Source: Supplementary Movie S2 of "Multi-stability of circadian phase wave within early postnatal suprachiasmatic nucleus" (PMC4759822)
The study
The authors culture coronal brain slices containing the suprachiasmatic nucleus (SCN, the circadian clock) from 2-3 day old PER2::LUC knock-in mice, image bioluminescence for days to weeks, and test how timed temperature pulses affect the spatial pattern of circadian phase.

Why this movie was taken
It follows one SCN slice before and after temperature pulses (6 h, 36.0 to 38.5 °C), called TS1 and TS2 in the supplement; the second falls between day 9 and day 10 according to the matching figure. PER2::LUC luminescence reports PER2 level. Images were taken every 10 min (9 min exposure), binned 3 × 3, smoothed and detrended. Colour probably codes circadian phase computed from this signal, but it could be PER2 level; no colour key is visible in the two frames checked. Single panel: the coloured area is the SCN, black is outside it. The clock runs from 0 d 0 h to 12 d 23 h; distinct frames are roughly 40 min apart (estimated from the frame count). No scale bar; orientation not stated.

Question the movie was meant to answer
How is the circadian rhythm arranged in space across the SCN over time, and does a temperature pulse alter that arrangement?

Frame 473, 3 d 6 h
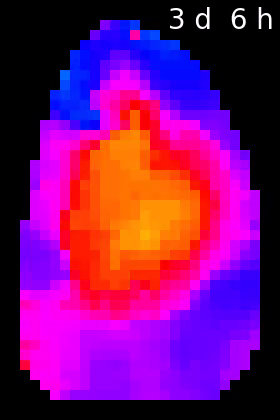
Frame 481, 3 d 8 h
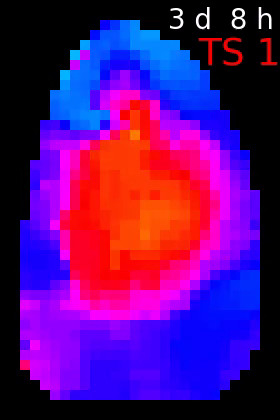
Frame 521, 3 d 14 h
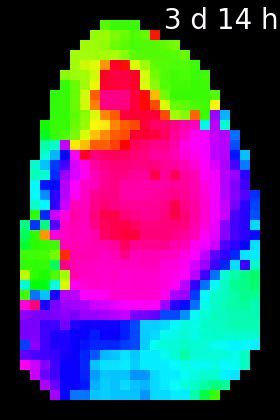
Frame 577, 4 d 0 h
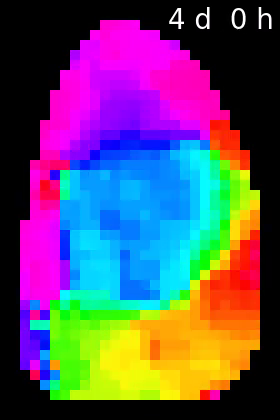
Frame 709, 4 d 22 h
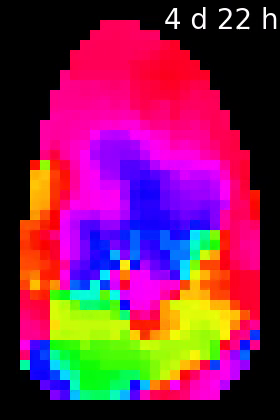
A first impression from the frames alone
Regions at nearly the same clock phase answer TS1 very differently. Seen: at 3 d 8 h the small flank population and the opposite-end side lobe occupy almost the same phase. By 3 d 14 h the flank population has moved through about 9 h of the cycle, the opposite-end lobe only about 4 h, and the far flank, at a nearby phase, hardly at all. The notes explain TS1 by phase-dependent resetting, but one phase response curve shared by all cells does not easily give this. Inference: regions may differ in heat sensitivity or rhythm amplitude, or the cells may sit near a critical phase where tiny differences give opposite outcomes. Spread of the computed phase across time could exaggerate the contrast.

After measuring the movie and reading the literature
One heat pulse, equal phases, different clock resets
In one cultured mouse brain clock, two regions at about the same time of cycle were reset four to five hours apart by one heat pulse, a gap that largely closed within two days; the cause is untested, but a pulse landing near a tipping point of the rhythm is the likeliest.

What could not be tested comes first. This is one pulse in one slice; the movie carries filtered phase and no amplitude; the phenomenon did not recur in either pulse of the only other heat-pulsed slice opened.

The pixels do show what the reader described. During the first heat pulse the left lobe ran through 8.9 h of cycle, the lower right 4.4 h and the right flank 0.8 h. Phase at pulse onset is a poor starting point, because smoothing mixes in what follows, so I extrapolated each block from the undisturbed days.

The contrast then splits. The right flank began 2.6 h behind the lobe, across the steep break, so one steep response curve is enough for it. Lobe and lower right began 0.4 h apart, yet in 19 of 19 lobe blocks the shift exceeded that of lower-right blocks at equal phase, by a median of 5.2 h. A pseudo-pulse gave the same sign at 1.1 h, leaving about 4 h. Equal-phase spread is 2.6 h, against under 0.9 h in five of five comparison windows in S1 and S2, though those sample the break poorly. Late windows of the TTX movie reach 1.85 h with no heat pulse. Leaving out the lower and right group still leaves 1.4 h, so it is not the only source of scatter.

Different heat sensitivity does not follow. The gap falls from 5.2 h at 92 h to under 1 h by 116 h in the core regions, but wider regions still show 2-3 h at 117-128 h. Winding points are absent before the pulse, present by 85 h and gone by 180 h. The left side crosses the break through a 12 h shift, the right and bottom through zero, as expected around a phaseless point (established theory). The paper's simulation with a uniform pulse also has equal-phase points with unequal outcomes near its break, in a narrower band. A critical phase with coupling and small local differences is my preferred cause (0.6), by inference. Regional sensitivity and exaggeration by the phase computation remain open.

The authors state most of this frame, including possible non-uniform response curves, but give no response curve for this slice. The later PMC9203024 counts singularities, apparently in this record. What remains new is small: a measured pair of equal-phase regions in one slice that took different branches.

Deciding test: raw traces with amplitude, and graded pulses repeated at the same phase. If the lower right always needs more heat, sensitivity is regional; if the odd region moves with the wave, it is a critical-phase effect.

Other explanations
1. Regional difference in heat sensitivity or amplitude (weak resetting at lower right): about 0.2 as main cause. For: contiguous off-curve block; lower-right shift slope -0.5 against -1.1 to -1.3 in lobe, cap, centre; TS2 shift smaller too (-1.2 against -2.2 h). Against: slope is -1.0 in the 92-116 h window, the gap largely decays, and only 1 lobe block could be phase-matched at TS2.
2. Artefact of phase computation (12 h polynomial, 24 h detrend, Hilbert) or the acute PER2 drop: about 0.2 as main cause, and likely to exaggerate in any case. For: phases at 481 lie 2-3 h beyond the pre-pulse fit; apparent post-pulse periods are odd (lower right 21 h, right flank 17 h), so a linear fit is a poor clock there; 1.1 h gap without a pulse. Against: 5 of 5 comparison windows processed alike stay below 0.9 h, but these sample the break poorly.
3. One smooth PRC for all: enough for the right flank; does not fit lobe against lower right.
4. Pre-pulse phase difference of several hours: not seen (0.4 h by fit), although the break is steep and a small difference matters more there.

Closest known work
Nearest: PMC4759822 (source, opened): same movie; unstable point, bubbles and possible non-uniform PRCs stated. Left as new: a measured equal-phase, unequal-shift pair in this slice.
PMC9203024 (passages opened): re-analyses the source paper's data, shocks at 3.3 and 9.6 d, which match this movie's TS1 and TS2 (my inference); singularities last about 3 d and, in the model, peak at the unstable point. My winding points are therefore not new. No regional shift comparison in the passages read.
PMC13645230 (passages opened): model; dorsal and ventral SCN shift oppositely to one heat pulse because their phases differ. Here phases were about equal.
PMC9543151 (passages opened): ventral and dorsal cells shift differently after a light-cycle delay; different stimulus.
PMC11802799 (passages opened): resetting described by amplitude and phase in mouse cells and tissues; no within-slice map in the passages read.
PMC10423250 (abstract only): model of singularity behaviour.

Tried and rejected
Phases read straight from frame 481: contaminated by smoothing, replaced by pre-pulse fits. Single PRC: fails for lobe against lower right only. Amplitude test: cannot be run, the movie carries only phase. TS2 as sensitivity test: 1 matched block, near the stable phase, no power. Dorsal/ventral explanation: the off-curve group includes the right flank, and there are no anatomical markers. Model as a matched control: starting phase already disturbed.

